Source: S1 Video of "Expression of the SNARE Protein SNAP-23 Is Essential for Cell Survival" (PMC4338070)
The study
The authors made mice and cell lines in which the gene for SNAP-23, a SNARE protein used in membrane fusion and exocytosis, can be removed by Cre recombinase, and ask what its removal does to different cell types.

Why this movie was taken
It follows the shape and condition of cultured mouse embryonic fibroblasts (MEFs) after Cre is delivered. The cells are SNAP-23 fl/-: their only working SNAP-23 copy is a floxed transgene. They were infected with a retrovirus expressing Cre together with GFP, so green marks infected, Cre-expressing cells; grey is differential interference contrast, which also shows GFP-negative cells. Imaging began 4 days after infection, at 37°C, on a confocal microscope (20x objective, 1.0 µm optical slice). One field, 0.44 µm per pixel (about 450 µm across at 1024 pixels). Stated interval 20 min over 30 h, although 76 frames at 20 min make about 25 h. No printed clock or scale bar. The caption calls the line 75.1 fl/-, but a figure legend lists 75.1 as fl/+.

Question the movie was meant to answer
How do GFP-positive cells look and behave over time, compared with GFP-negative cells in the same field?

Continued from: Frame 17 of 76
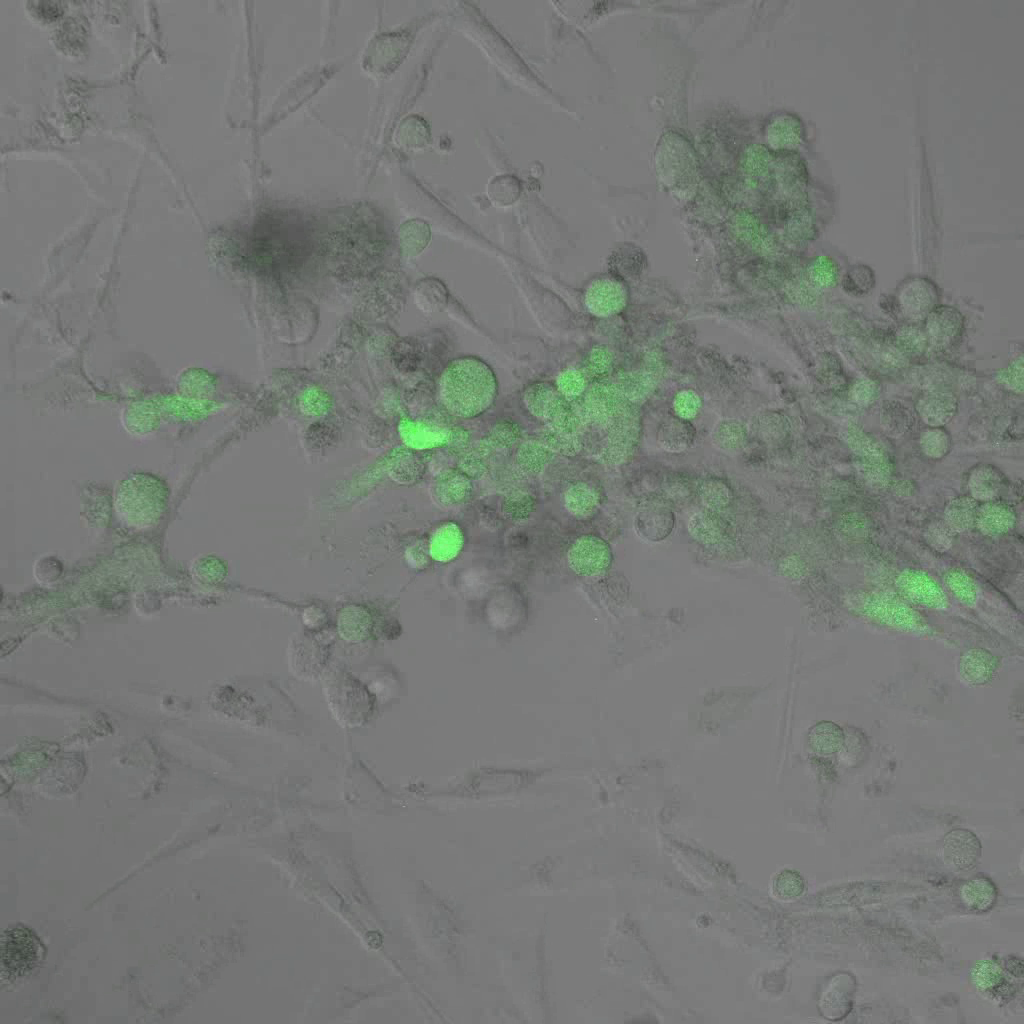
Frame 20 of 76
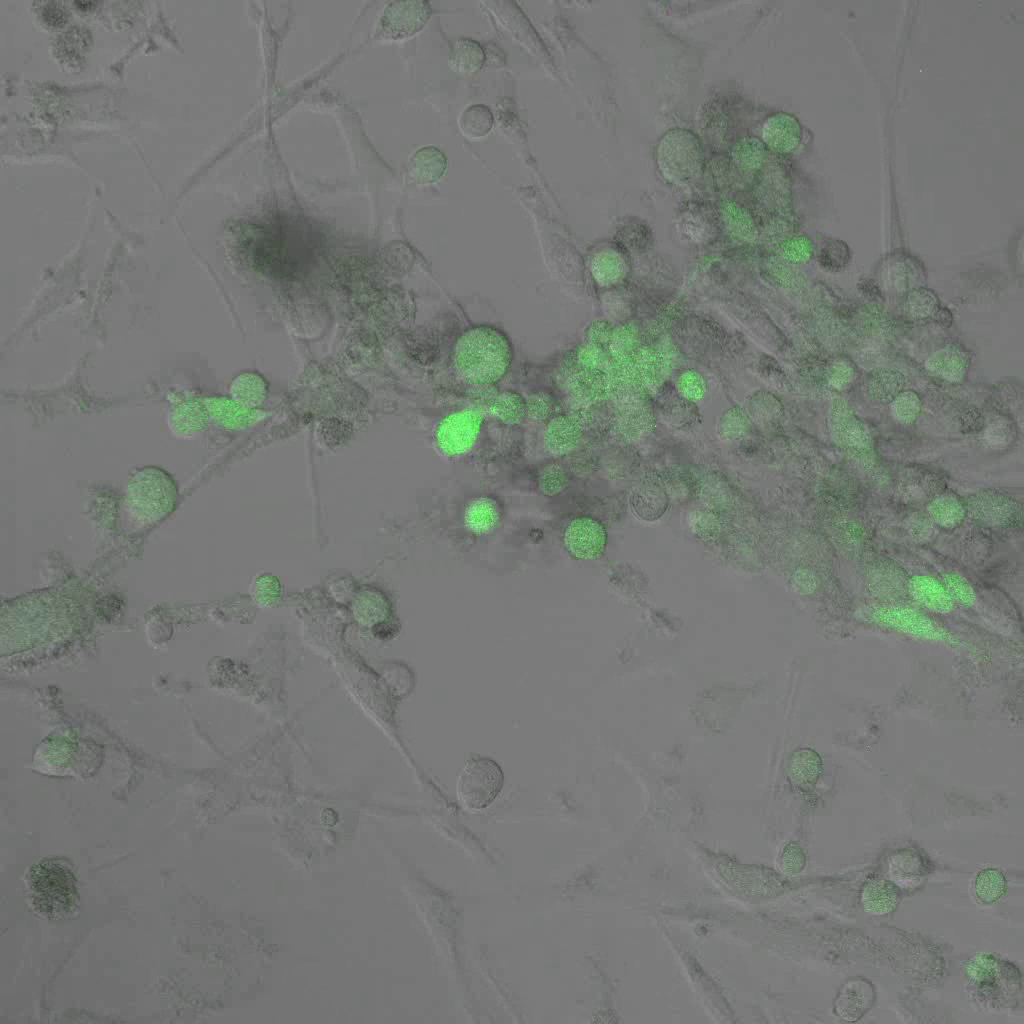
One GFP-positive cell stretches to its limit and then lets go. The tapered process below the bright spindle narrows and sharpens for 40 minutes until it appears continuous with that cell. Within the next 20 minutes it is gone, leaving a swollen teardrop attached to the central clump by a short neck. Slow thinning followed by sudden loss fits a rear adhesion failing under tension, with the process's cytoplasm recoiling into the body. I had read the process as a separate anchored sheet; it was more likely this cell's tail, though overlap remains possible.

The broad GFP-positive cell at the left also loses its concave arms and becomes a blunt, convex body, yet it keeps its place on the strand, so it has given up some anchors rather than let go. This could reflect failing SNAP-23-dependent adhesion renewal, but general death would look similar. Below the clump, the bright sphere of the pair shrinks and blurs in the last interval as its pale partner disappears, probably because both shift out of the optical slice.

A GFP-negative spindle on the lower substrate rounds smoothly over the same hour. With no blebbing visible, mitotic rounding is plausible; division or respreading would support it.

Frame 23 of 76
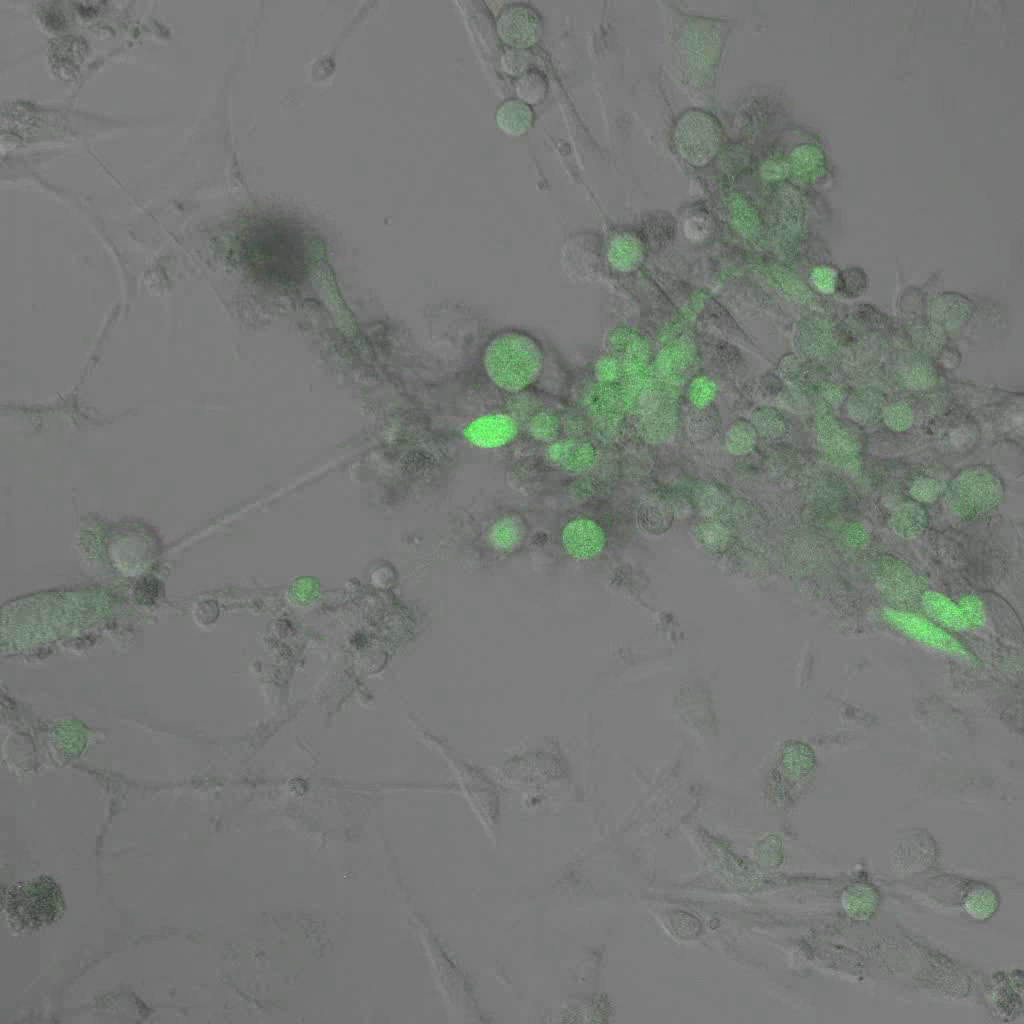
The fibroblast network on the left appears to break under tension, and the infected cells hanging on it go with it. Three GFP-positive cells clustered there vanish within one interval, while the blunt cell that lost its arms stays on at the field's edge. The cluster's granular support draws about 35 µm toward the central clump over the hour, and a straight, taut strand still links it to a round GFP-positive cell, which pales in the last interval without losing its outline. Contraction tearing weak adhesions fits the joint disappearance better than simultaneous lysis.

Collapse is still not universal. Beside the dark mass, a round GFP-positive body is replaced by an elongated one reaching toward the clump, respread or passively stretched. A weakly GFP-positive, flat, concave-edged cell enters at the top, clearly adherent. The bright teardrop rounds, then regains points.

Below the clump, the once-bright sphere of the pair dims to less than half, with a blurred edge, then partly recovers, so its fading is probably movement out of the optical slice, not death. The rounded GFP-negative cell becomes a teardrop, then irregular, without visible division, which weakens the mitotic reading.

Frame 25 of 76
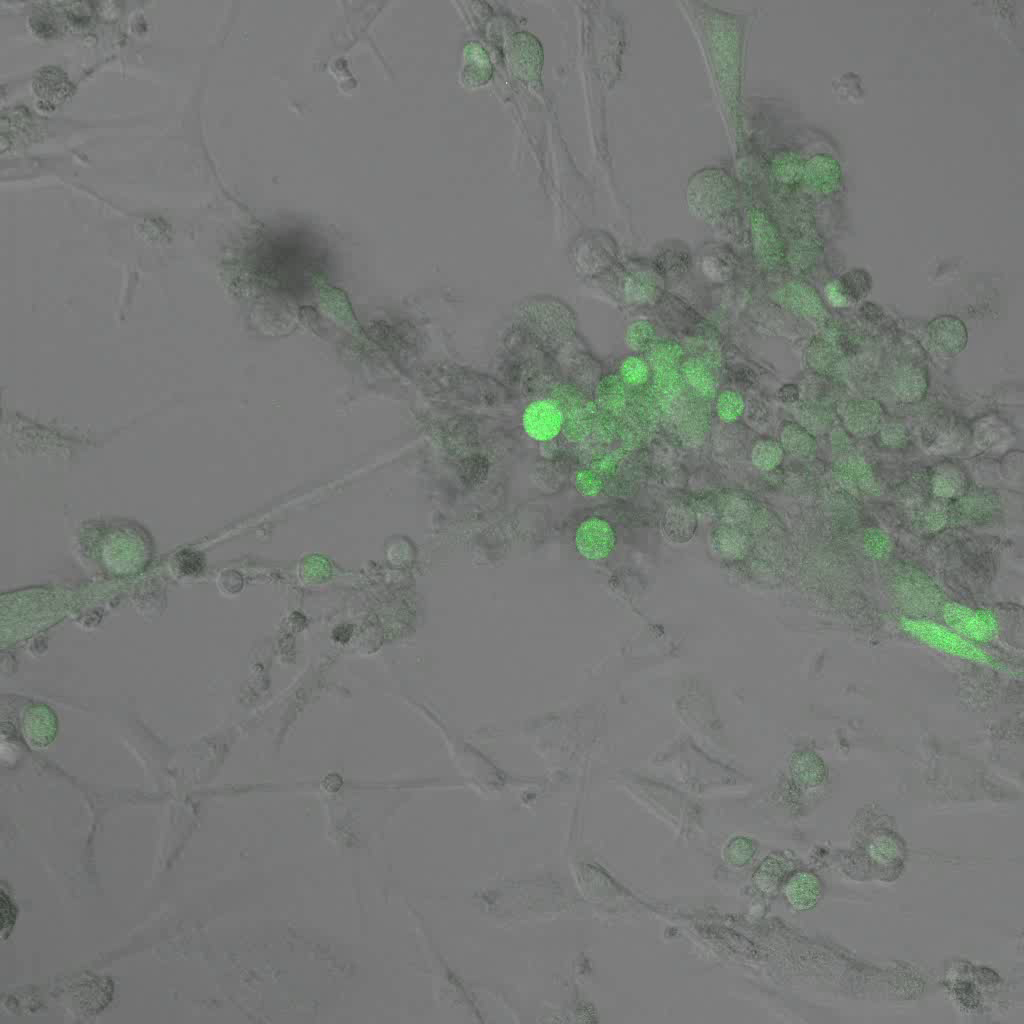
The brightest GFP-positive cell finally gives up its shape. Its two points persist for 20 minutes, then it becomes a smooth sphere within one interval while moving into the clump, as expected if its last tethers failed and cortical tension took over.

The large GFP-positive sphere beside it fares differently: it is replaced within one interval by a pale, dome-shaped outline that stays pale while its neighbour remains bright. Membrane failure with GFP leakage is plausible, but tipping out of the optical slice could look alike. A left-hand round body that seemed nearly GFP-free now shows GFP at its centre, so a single frame can misclassify infected cells.

Other Cre-expressing cells still bear tension: the flat one at the top draws a long tail down to the clump, and the blunt left-edge cell tapers along the strand. At lower right, GFP-negative processes retract as round GFP-positive cells shift together, suggesting the passengers move with their support; other GFP-negative fibroblasts remain spread.

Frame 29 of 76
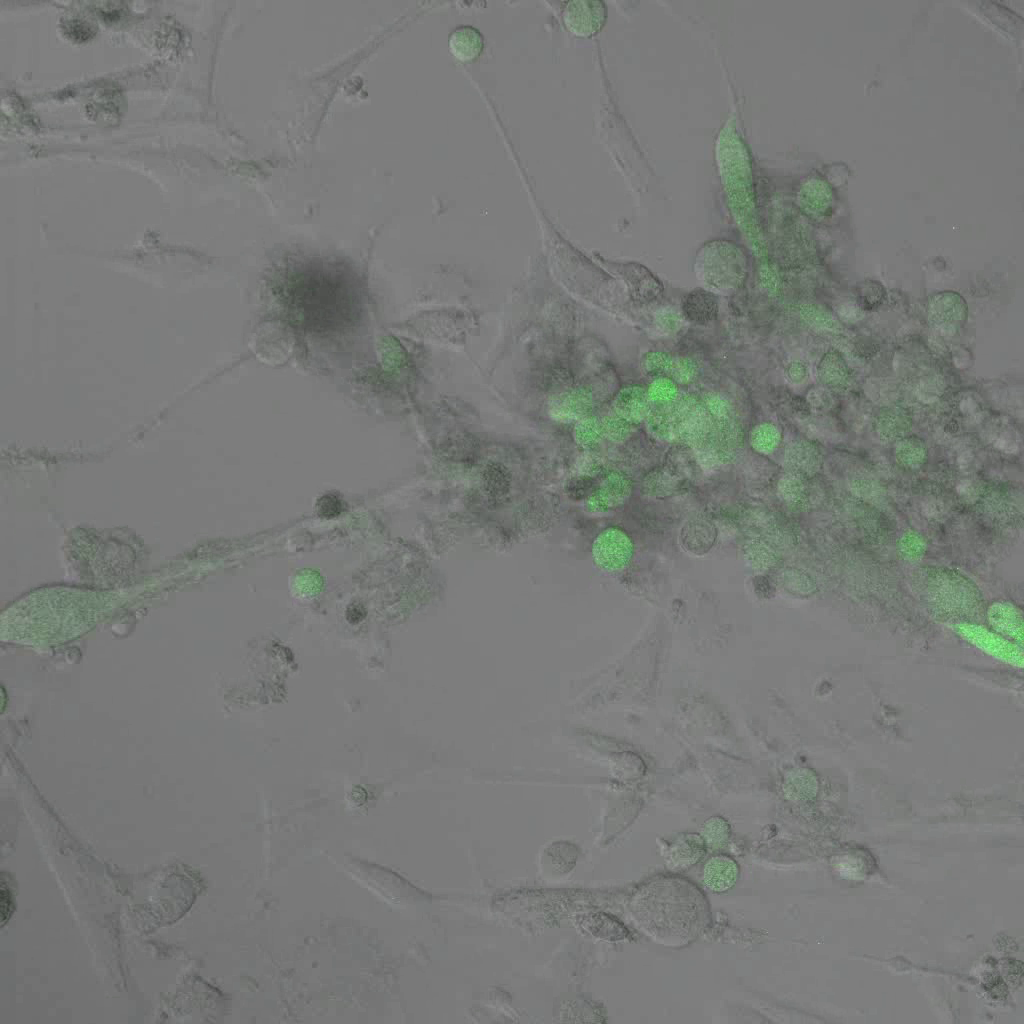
Cre-expressing cells are losing their anchors on the open substrate and being drawn onto the clump. The flat GFP-positive cell at the top narrows gradually, then by frame 29 becomes a thick spindle reaching into the clump, with a thin fibre trailing from its other end. This fits slow rear detachment, leaving a retraction fibre. The left-edge cell contrasts with it: it enters as a full spindle with a long process along the strand, so polarity and adhesion survive in some infected cells.

Death now looks likely beside that spindle, where the round body with central GFP turns granular and lobed as its GFP disappears, suggesting blebbing and leakage. The brightest sphere also fades over the last 40 minutes, but its edge blurs first, so leaving the optical slice is equally plausible.

GFP-negative cells change both ways. Below, a broad, granular one rounds into a large sphere, without division so far, while above the clump a spread cell replaces compact, granular bodies, through respreading or immigration.

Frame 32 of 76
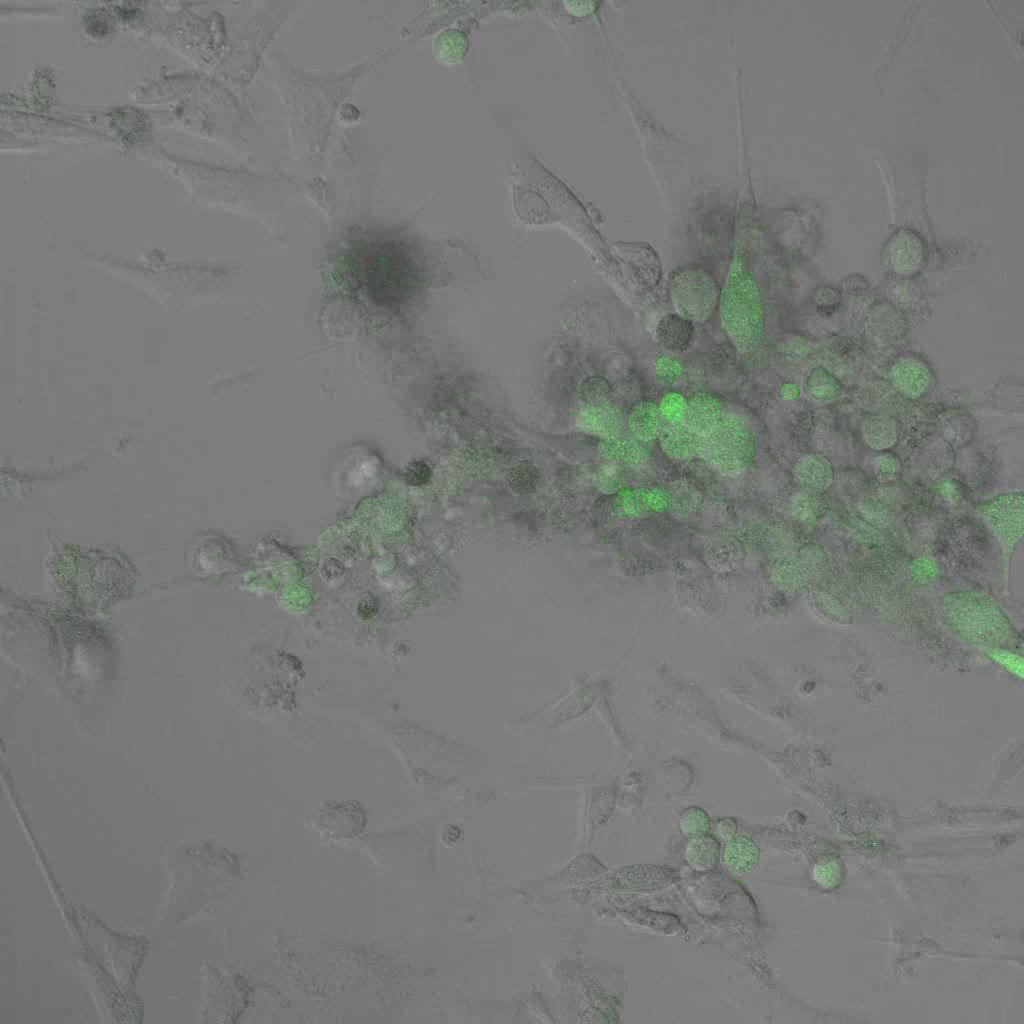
The left-edge Cre-expressing spindle loses its shape much faster than it lost ground. It first slides toward the clump as a tapered cell; within the next 20 minutes its body and long process are gone, and rounded GFP-positive and GFP-poor bodies are heaped tens of micrometres further along the strand. Rear adhesions probably failed under tension, recoiling the cell and its neighbours inward. I overread its polarity as durable adhesion: its hold was temporary.

The upper GFP-positive spindle yields gradually instead, shortening into a teardrop behind a long retraction fibre. In the clump, a bright sphere reappears where the brightest one faded, probably the same cell returning to the optical slice rather than having leaked. The bright sphere below the clump stays round, then vanishes in one interval without debris, together with its round GFP-negative neighbour; the pair more likely lifted away or left the slice than lysed. A concave-edged GFP-positive cell now enters at the right, so some infected cells remain adherent.

GFP-negative cells retract too: the one above the clump loses its long process. The large lower sphere, however, becomes broad and irregular without visible division, suggesting reversible rounding rather than mitosis.

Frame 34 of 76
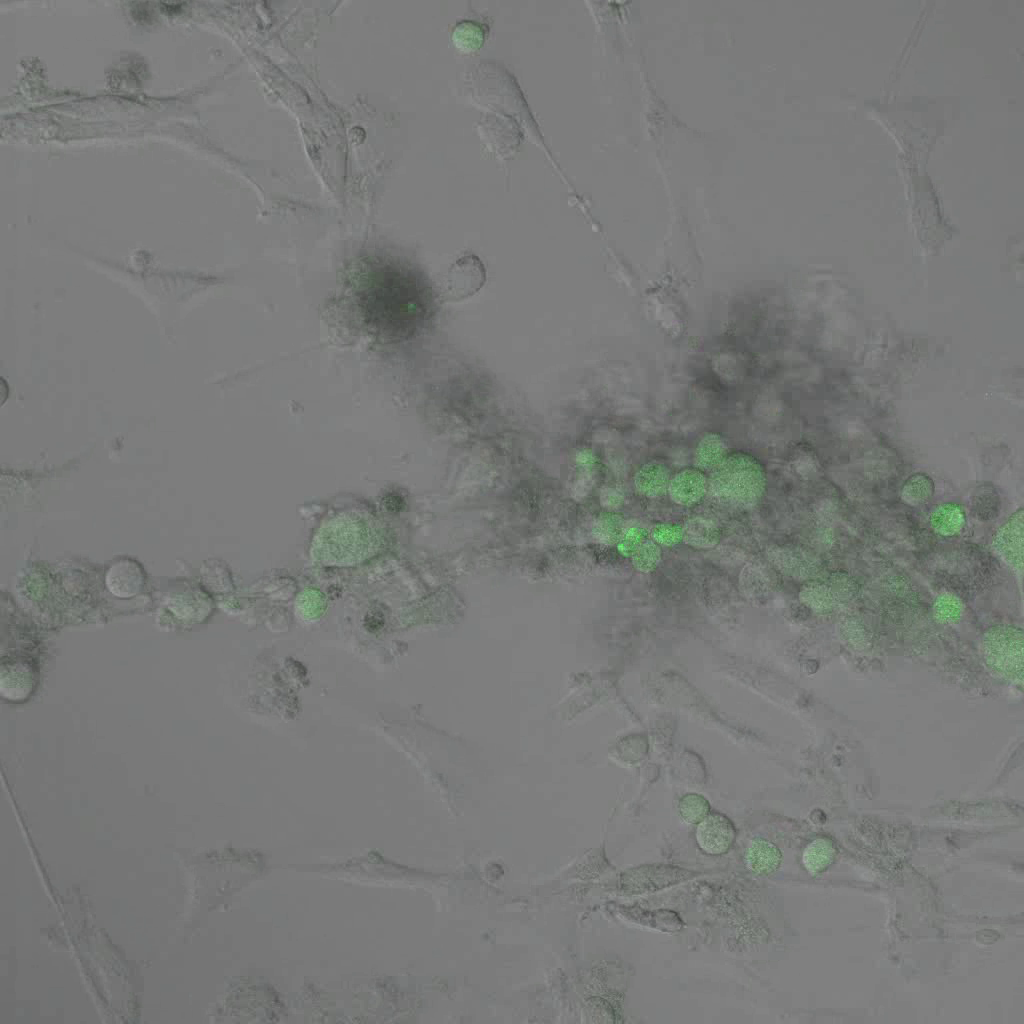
The clump has torn free along its upper side, and its cells drop toward the lower substrate. The upper GFP-positive teardrop shortens behind its retraction fibre, then cell and fibre vanish in one interval along with several round neighbours, leaving a dark blur. Such a joint disappearance fits the last tether failing and the cells lifting out of the optical slice better than simultaneous lysis. The GFP-positive core sinks about 10 µm in this step and about as much in the step before, so the clump was already pulling before the tether failed.

Tension also acts outward: round bodies on the left strand move up to 40 µm away from the clump as the strand straightens. My picture of everything being drawn inward was too simple. On the same strand an elongated GFP-positive cell thickens into a large oval, perhaps the collapsed left-edge spindle now rounding up.

GFP-negative fibroblasts generate their own movement. One crawls away from the clump, drawing out a long tail; below, a rounded cell extends two long processes within 40 minutes, confirming that rounding can be reversible. No free round GFP-positive cell respreads this way here.

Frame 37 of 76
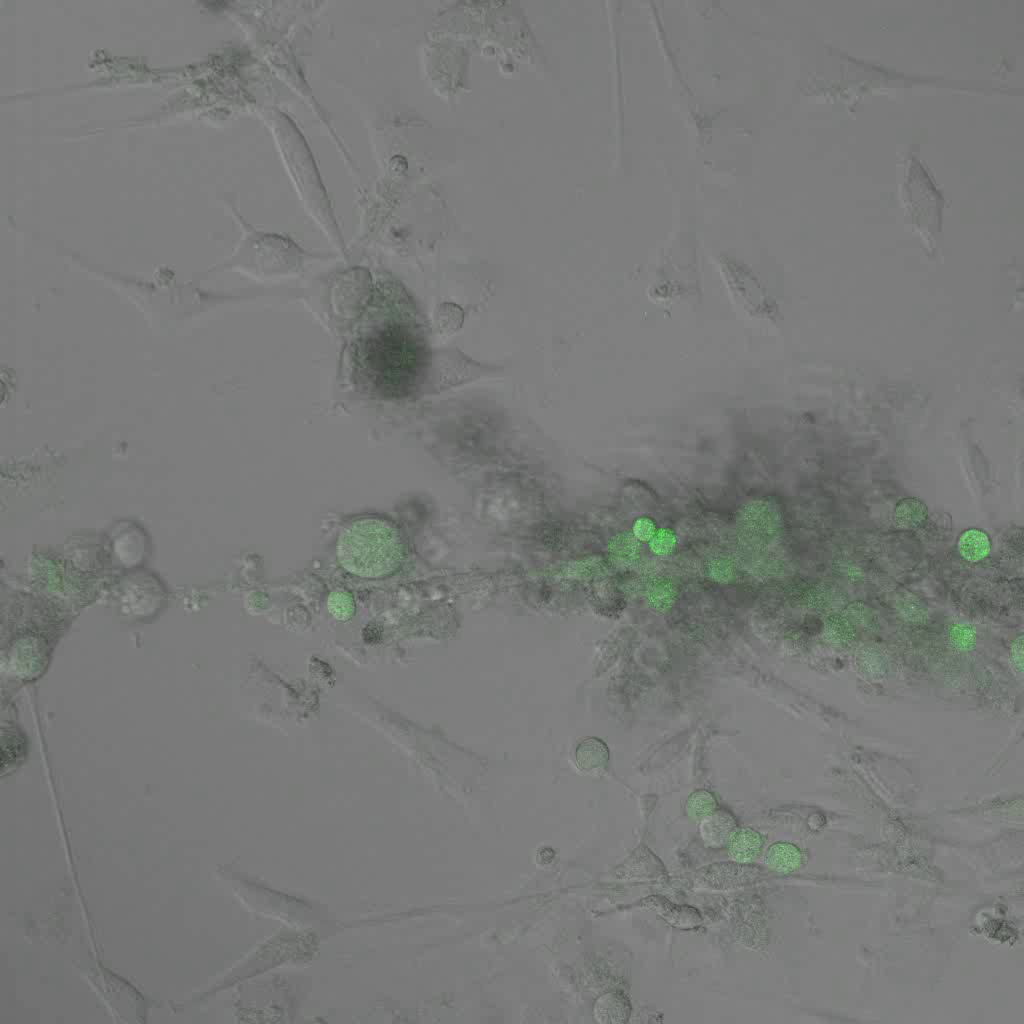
The torn clump keeps sinking in steps rather than relaxing smoothly. Its trackable infected cells drop about 6 µm in the first 20 minutes, almost stop in the next, then drop about 6 µm again, so it still seems to be pulled on and to meet intermittent resistance. Several cells in its upper row blur and lose distinct outlines while a bright pair below stays sharp, probably as packing shifts the upper ones through the optical slice.

The left strand is pulled both ways: its GFP-positive and GFP-poor bodies separate, leaving a thin link, while the mass at the far left gains taut, concave edges. On the strand nearer the clump, the large GFP-positive oval rounds over about 40 minutes into a smooth sphere nearly 30 µm across.

Below, four round cells, mostly GFP-positive, gather into a chain without respreading, probably carried by adherent fibroblasts beneath or sticking to one another. At the top, a GFP-positive sphere leaves ahead of the crawling GFP-negative cell, perhaps as its passenger; that cell loses its long tail and broadens.

GFP-negative cells stretch around the dark mass, still adherent, although a broad one at upper left is replaced by thin processes and granular bodies.

